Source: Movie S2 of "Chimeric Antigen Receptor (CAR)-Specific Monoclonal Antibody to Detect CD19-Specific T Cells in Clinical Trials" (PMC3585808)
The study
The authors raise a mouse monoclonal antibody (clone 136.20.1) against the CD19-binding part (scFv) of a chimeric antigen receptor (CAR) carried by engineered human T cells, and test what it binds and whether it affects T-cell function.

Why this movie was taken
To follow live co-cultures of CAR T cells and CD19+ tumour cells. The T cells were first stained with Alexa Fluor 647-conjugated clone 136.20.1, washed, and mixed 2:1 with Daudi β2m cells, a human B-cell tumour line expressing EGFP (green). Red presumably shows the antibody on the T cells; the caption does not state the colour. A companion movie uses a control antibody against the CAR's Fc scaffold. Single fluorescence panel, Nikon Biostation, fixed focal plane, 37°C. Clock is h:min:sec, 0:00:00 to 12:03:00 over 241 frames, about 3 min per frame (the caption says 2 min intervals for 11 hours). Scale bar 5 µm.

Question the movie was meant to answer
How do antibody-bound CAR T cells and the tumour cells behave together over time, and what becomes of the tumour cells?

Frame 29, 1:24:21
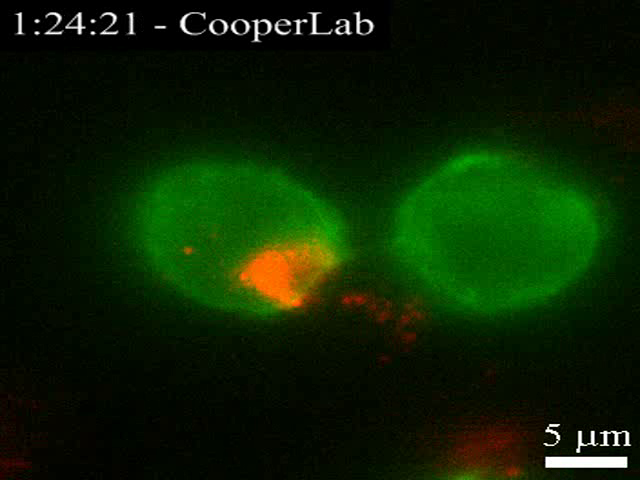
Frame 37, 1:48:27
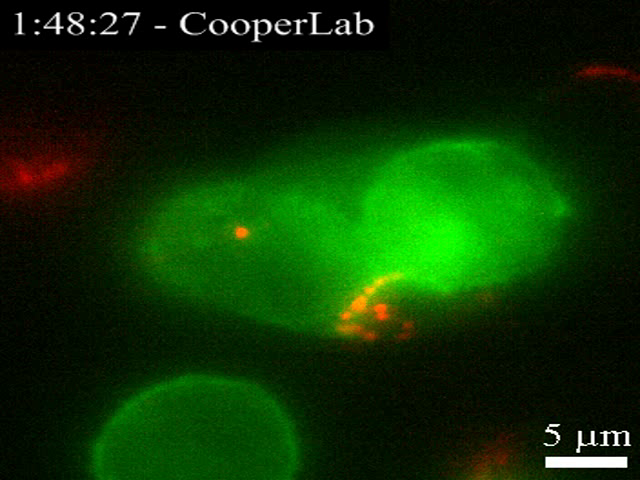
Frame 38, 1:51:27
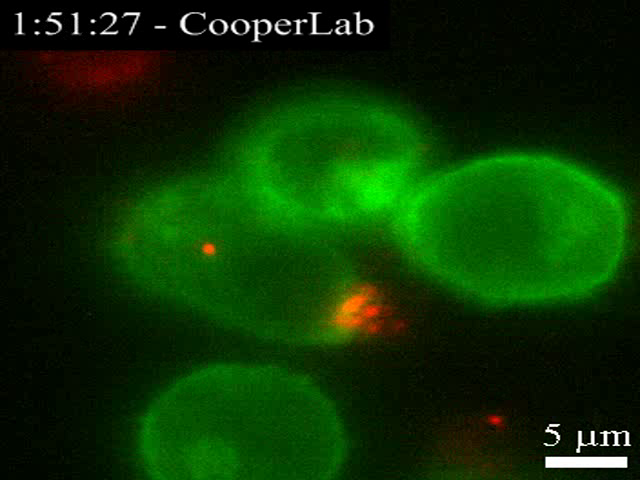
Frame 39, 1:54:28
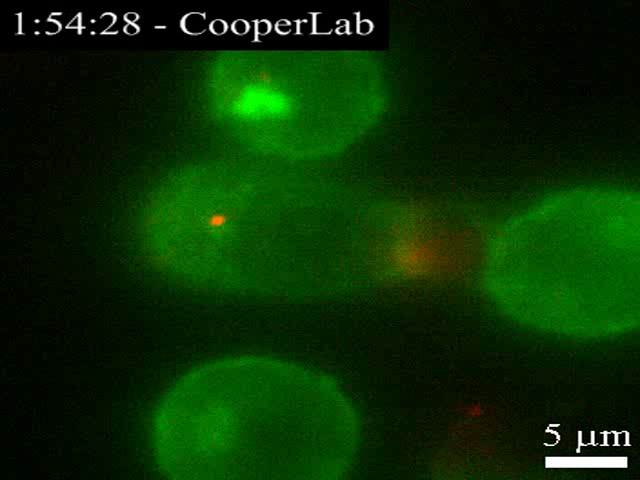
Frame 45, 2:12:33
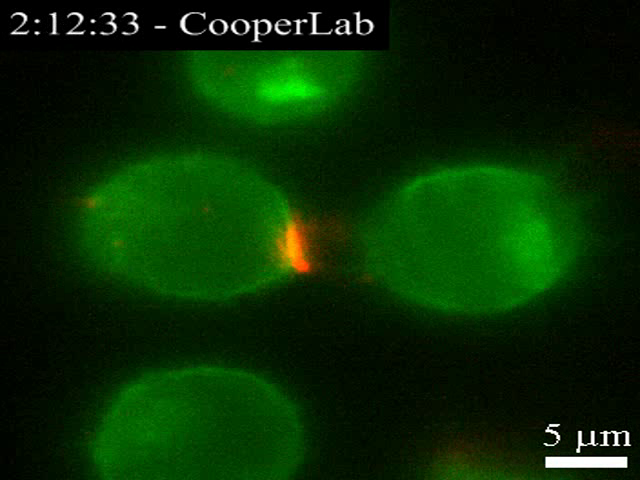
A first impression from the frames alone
Long T-cell contact leaves one tumour cell unblebbed while another without a visible contact balloons first. Seen: clone 136.20.1 stays on the second Daudi cell from about 1:21, with no clear bleb for roughly eight hours. Another Daudi cell buds a bulge at 3:15 with only a speck and blurred label near it. Inference: duration of CAR label is a poor predictor of killing here. The scFv-bound antibody may allow adhesion but weaken lytic signalling, the T cell may be stuck and exhausted, the label may be transferred membrane without a killer behind it, or this Daudi cell may resist. The first cell could have received a brief earlier hit outside the frame, or died independently.

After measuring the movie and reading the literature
Tumour cells balloon despite an antibody-blocked T cell
In one movie, one tumour cell held for hours by an antibody-coated engineered T cell stays smooth for about 6.5 hours while a neighbour swells a balloon at 3:15; at least 2 of at least 5 tumour cells balloon and the held cell may do so later, which sits badly with the paper's "no lysis" caption, but no death marker or cause is available.

The first reader said that a Daudi cell held for hours by antibody-labelled CAR T-cell material does not bleb while another without visible contact balloons first, and inferred that contact time poorly predicts killing.

The tests that this inference needs cannot be run: there is no death dye, T-cell dye, Daudi-only movie or unblocked movie of equal length, and it rests on one held cell and one neighbour.

The sequence itself is real. A red T-cell body overlaps the held cell by 0:51 and becomes a mobile plate. About 1,000-9,000 red pixels lie on this cell in most early frames and almost none on the lower-left cell. The held cell shows no bleb until about 7:55. The lower-left cell is smooth at 3:12:48, carries a bud at 3:15:48 and then a large balloon.

Three facts narrow it. T-cell processes approached the lower-left cell to 1.2-1.8 um at about 1:45, but touching was not measured, and the frame edge later hides part of the cell. Second, it is not alone: at least 2 of at least 5 Daudi cells clearly balloon, and a further ring appears at 6:10 with an uncertain owner. Third, the held cell itself probably balloons. A ring lies over it from about 8:00-8:30 and appears to share its outline from about 10:08. With drift removed, the ring still moves with the held cell (partial r 0.84; jump -40 against -39 px), although from frame 199 to 203 they move unequally and quiet frames give only 0.56.

Movie S1 shows a similar balloon on one touched Daudi cell, but after a bright compact stage not seen here; its second touched cell may already have ballooned before filming. S1 therefore neither repeats nor refutes the finding.

The paper reports the held cell as intact for more than 6 h. It also says that no tumour lysis occurred in this movie, which does not fit the balloons if they mean, as in S1, killing. Its Fig. S7 shows almost no block of Daudi lysis near the movie's 2:1 ratio. Incomplete blocking with ordinary variation is my preferred reading at about 50%; spontaneous or light damage is at about 25%. Variable contact and outcome are known for killer T cells and CAR T cells from the same group have been profiled at scale. What is left is a small correction to one movie's caption, not a rule about contact time.

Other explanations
(a) Spontaneous or light-induced ballooning without T cells (about 25%). For: no contact measured before the bud; S1-like bright compaction not seen; 12 h imaging. Against: other Daudi cells in the same field are smooth at 3:15 (1 of 4 in view buds). No Daudi-only movie, so not excluded.
(b) Antibody permits adhesion but blocks lytic triggering in the held conjugate; another T cell hit the neighbour (about 20%). For: the authors' reading of the held cell and EL4 inhibition. Against: Fig. S7 at low E:T; probable late balloon on the held cell. It overlaps the main explanation and is not separable here.
(c) Plate is transferred CAR membrane with no T cell behind it (about 5% in the early hours; open after label loss). For: separate red specks on the held cell. Against: a large mobile red body at frames 16-35 and a plate that changes shape for hours; CAR transfer was not observed for CD19 CAR-T with Daudi.
(d) Resistant Daudi cell or exhausted T cell: untestable here.

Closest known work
Nearest: PMC8410835 (opened, passages): CTL contacts last minutes to hours, some CTL repeatedly contact targets without killing, lag to death 1.8 +/- 1.5 h, several hits often needed. Same: loose coupling of contact and death. Differs: TCR-driven CTL, mainly melanoma; leukocyte targets reported to die in under 5-25 min.
PMC3585808 (source, opened): long non-lethal engagement reported; ballooning of other cells in S2 not.
PMC7386628 (opened, passages): simulations of heterogeneous, delayed-onset killing over 12 h.
PMC4288473 (opened, abstract): CD19 CAR+ T cells from the same group, thousands of nanowell contacts, single and serial killers; no antibody block.
PMC10749292 (opened, passages): CAR transfer to tumour cells, not observed for CD19 CAR-T against Daudi.
Left as new: only that this movie shows balloons its caption does not mention. PMC3990296, PMC4649306 and PMC9433104 were seen in search only.

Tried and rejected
Hough circle fits to the late ring, right-cell bleb and lower-left balloon failed on most frames and were not used. The threshold gap merged cells; watershed replaced it and went against touching contact. Raw ring-patch correlation (r 0.97) was confounded by shared drift and redone as a partial correlation, with mixed sub-windows. The claim that a touched S1 cell stayed unballooned was withdrawn after a closer look. Dimming as a leakage readout was rejected because focus, area and bleaching change together.

